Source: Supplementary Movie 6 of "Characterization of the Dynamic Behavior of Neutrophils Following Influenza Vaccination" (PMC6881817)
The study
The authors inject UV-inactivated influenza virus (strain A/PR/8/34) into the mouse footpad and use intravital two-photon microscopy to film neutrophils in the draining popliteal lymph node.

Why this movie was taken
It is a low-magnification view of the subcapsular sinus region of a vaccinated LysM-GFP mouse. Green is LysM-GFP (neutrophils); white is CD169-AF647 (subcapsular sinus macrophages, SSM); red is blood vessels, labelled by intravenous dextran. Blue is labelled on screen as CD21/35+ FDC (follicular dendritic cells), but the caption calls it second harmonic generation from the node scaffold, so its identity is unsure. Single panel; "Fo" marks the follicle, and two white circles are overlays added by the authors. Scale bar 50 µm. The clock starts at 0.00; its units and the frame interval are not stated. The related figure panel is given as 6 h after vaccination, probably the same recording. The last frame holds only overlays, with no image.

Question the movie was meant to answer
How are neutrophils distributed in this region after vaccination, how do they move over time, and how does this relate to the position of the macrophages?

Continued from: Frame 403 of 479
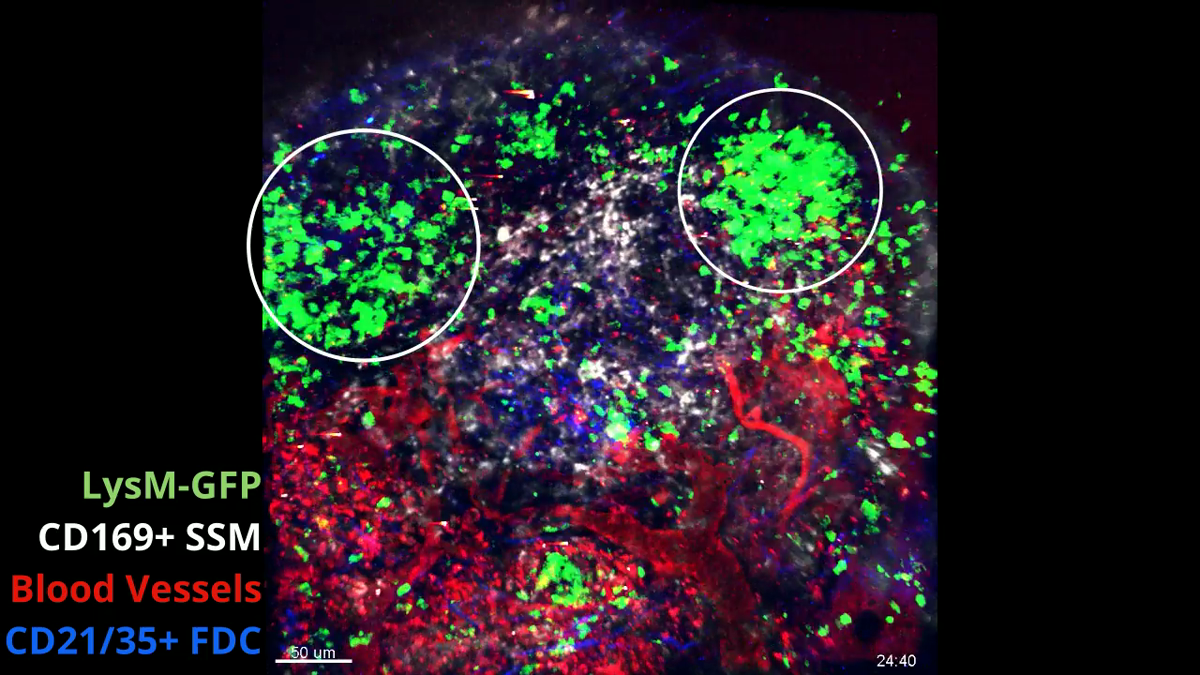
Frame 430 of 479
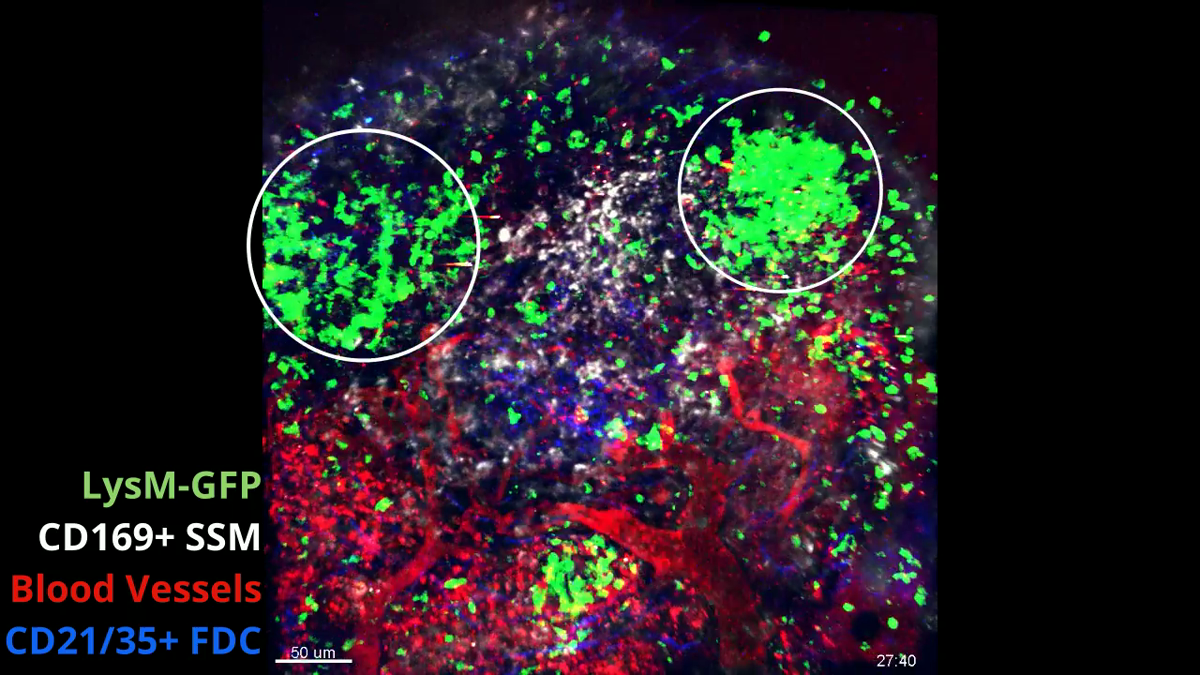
The swarm beside the vascularized flank becomes more completely packed and holds that state. A small gap opens in its core at 26:00 to 26:40 and nearly closes by 27:00, and by 27:40 most of the core is continuous, with a ragged fringe toward the follicle. Adhesion and local signalling probably keep holding it there. In infected lymph nodes, clustered neutrophils also desensitize their attractant receptors and arrest, which stabilizes the cluster (PMC8648768), and the same could apply here. Separate neutrophils remain around the flank vessels and outer margin.

Smaller groups do the reverse. The group beneath the capsular macrophage band breaks into scattered cells from 25:40, and the follicle-edge cluster shrinks by about half between 26:00 and 27:00. In the opposite territory, neutrophils draw into elongated strands with clearer spaces between them, perhaps by lining up along matrix or sinus boundaries, which are not resolved.

Deep to the follicle, the clump in dextran-rich tissue widens gradually into a loose, ring-like group, suggesting recruitment around a local source. Dextran-laden phagocytes could provide it, but that is a guess. A deep vessel beside it brightens abruptly only at 27:40, so a depth shift may exaggerate its final size but not its earlier growth.

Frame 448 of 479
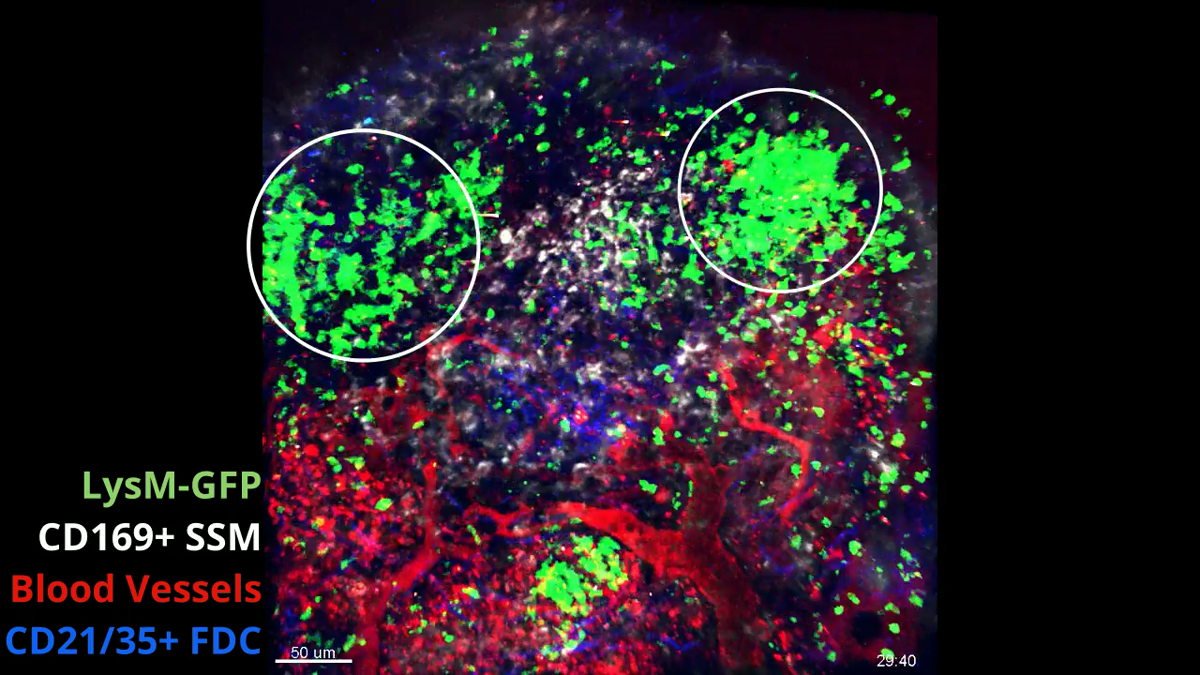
Neutrophils are spreading into the CD169+ network above the follicle, between the two large territories. Few were there at 27:40, but by 29:20 they cover more than three times the area, as single cells and small groups among the macrophages. The swarm beside the vascularized flank has a loosened, gap-filled margin facing them, yet it shows no net loss, and the few cells that can be followed do not head away from it. Arrival from deeper tissue is therefore as likely as shedding from its fringe. Its core stays dense.

In the territory away from the flank, the mesh forms new local centres. The group on its follicle-facing side thickens from about 28:20 and by 29:20 extends past the circled boundary as a dense clump, while the central strand breaks into small groups. The strands I linked to matrix or sinus boundaries are therefore short-lived, so shifting cell-to-cell attraction probably explains them better than a fixed track.

The follicle-edge cluster has all but dissolved by 29:40, completing its decline from the peak near 5:00, and the small clump deep in the follicle dwindles. The ring-like group in dextran-rich tissue closes into a compact, lobed clump, though a deep vessel beside it is still brightening, so part of that change may reflect depth.

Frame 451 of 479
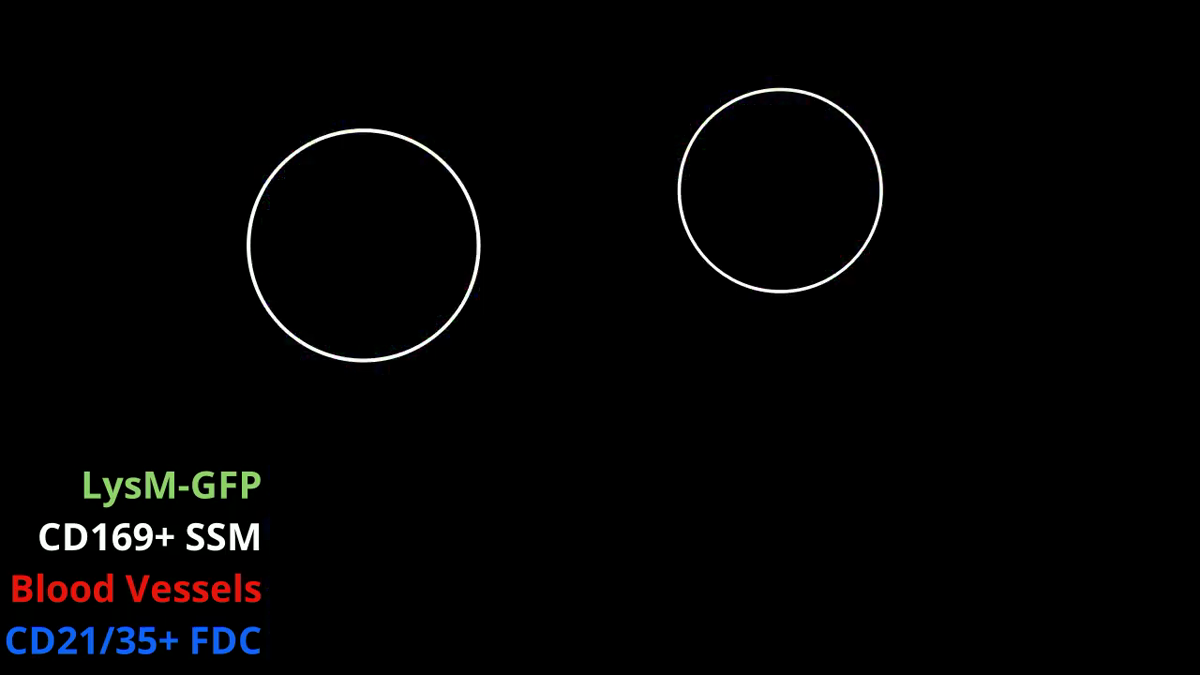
The large neutrophil swarms have no visible outcome here: the recording stops after 29:40, and all tissue signals vanish together, leaving only the overlays, so this is not cell death, clearance or dispersal.

At last view the node was still swarming. Neutrophils held a dense core with a loose fringe beside the vascularized flank, a mesh with local clumps in the opposite territory, and a compact group deep to the follicle in dextran-rich tissue.

Taken together, the swarm beside the flank loosened once, between about 5:00 and 8:00, then re-formed and kept growing, while the opposite territory filled early and kept rearranging. The cluster at the follicle's edge built up within minutes, shrank and almost disappeared, so small swarms were transient while the largest persisted. Lymph nodes infected by other microbes also hold both transient and persistent swarms (PMC7683517). Capsular CD169 signal fell to less than a quarter of its starting level, so its stability cannot be assumed. Local relay signals and adhesion probably sustain the swarms, but the movie labels neither the signals nor macrophage death, and the neutrophils' entry route remains unresolved.

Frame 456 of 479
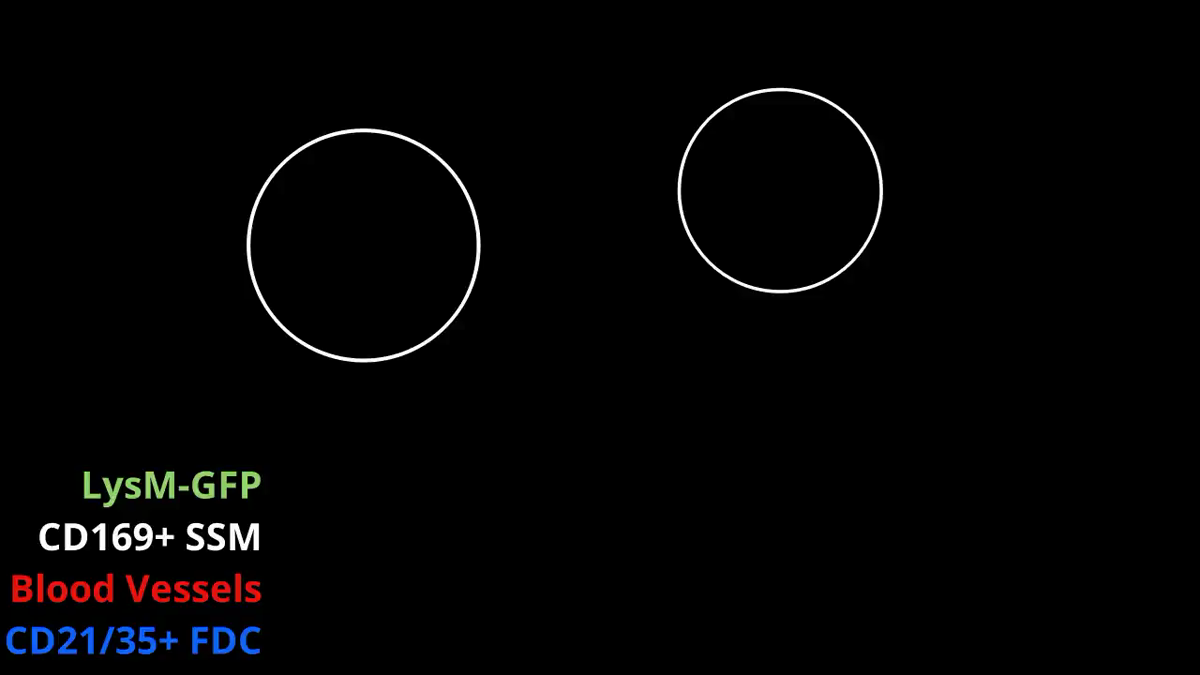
The node cannot be followed over this interval: no neutrophil, macrophage, vessel or follicle signal is present in either frame, only the authors' circles and labels, so nothing here reports a biological change. The last evidence remains the tissue seen just before the recording stopped, when neutrophils were still clustered in both territories flanking the follicle.

The movie therefore leaves open whether those large swarms later dissolved, as the small cluster at the follicle's edge did, kept growing, or damaged the macrophages beside them. Deciding between these would need longer imaging with individual cells tracked and a marker of macrophage death.

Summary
The node filters lymph from the vaccinated footpad. CD169+ macrophages beneath the capsule capture particles, and neutrophils enter this inflamed tissue. At 0:00, LysM-GFP cells, mostly neutrophils, were scattered or in small clumps, concentrated beside the follicle. By the end they covered more than three times the area, so the groups grew by recruitment, perhaps exaggerated by depth shifts. Images are 20 clock units apart and cells move only a few micrometres between them, so the clock almost certainly reads minutes and seconds.

Beside the vascularized flank, a swarm formed by 4:00, loosened until about 8:00, re-formed from 8:20 and packed tightly by 13:00. It then grew almost steadily, from about 3,300 to 5,700 µm² in projection, with a dense core at 29:40. The opposite territory filled until about 10:00, opened into a mesh, and kept forming new local centres. A small cluster at the follicle's edge appeared from about 2:00, peaked near 5:00 and had almost dissolved by 29:40. A clump grew deep to the follicle, mostly after 23:00. Neutrophil-derived attractants such as leukotriene B4, known from other tissues, probably sustain these swarms, but no signal is labelled. The large swarms had not resolved when the recording stopped.

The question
Partly. Distribution is clear: neutrophils concentrate in two territories flanking the follicle, on the inner side of the capsular CD169+ band, with fewer cells in the follicle. Their movement is partly clear. Swarms build, loosen or dissolve on separate timing, and isolated cells can be followed for a few minutes, crawling at roughly 4 to 7 µm per minute along winding paths. Those cells show no measurable bias toward the largest swarm; paths inside the swarms and entry routes are not resolved. The relation to macrophages is unresolved. Swarms sit mostly where CD169 signal is sparse, although neutrophils spread into the CD169+ network above the follicle after 27:40. Capsular CD169 signal falls smoothly from the start, to half by about 7:00 and less than a quarter by the end, while the deeper network fades far less. Macrophage loss, bleaching or depth drift could each explain this. The authors' later work, as reviewed elsewhere, describes clusters enlarging in macrophage-rich areas (PMC7683517).

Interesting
First, swarms of different size had different fates: the largest persisted and grew, while the follicle-edge cluster rose and vanished within half an hour. A persistent local trigger, or receptor desensitization that arrests clustered cells as in infected nodes (PMC8648768), could stabilize the large one. I am fairly sure of the pattern, but not of its cause. Three-dimensional tracking while blocking the leukotriene B4 receptor would test it.

Second, neutrophils gathered in dextran-rich tissue deep to the follicle, away from the capsular macrophages. Medullary macrophages are a plausible source, because inactivated influenza virus activates them preferentially in other work (PMC6413714). Growth began before the depth shifts at 24:20 and 27:40, so it is fairly convincing, though its final size may be exaggerated. Labelled virus, phagocyte markers and selective macrophage depletion would help.

Third, capsular CD169 signal fell while neutrophil groups grew. Influenza vaccine kills sinus macrophages in other work, with necrosis reported at 12 h and independent of neutrophils (PMC6413714), so neutrophils might respond to such death rather than cause it. Confidence is low: the smooth fade from the first image also fits bleaching, and depth changed abruptly near 24:20. A death reporter, a bleaching control with the same label and a neutrophil-depleted node would separate these possibilities.

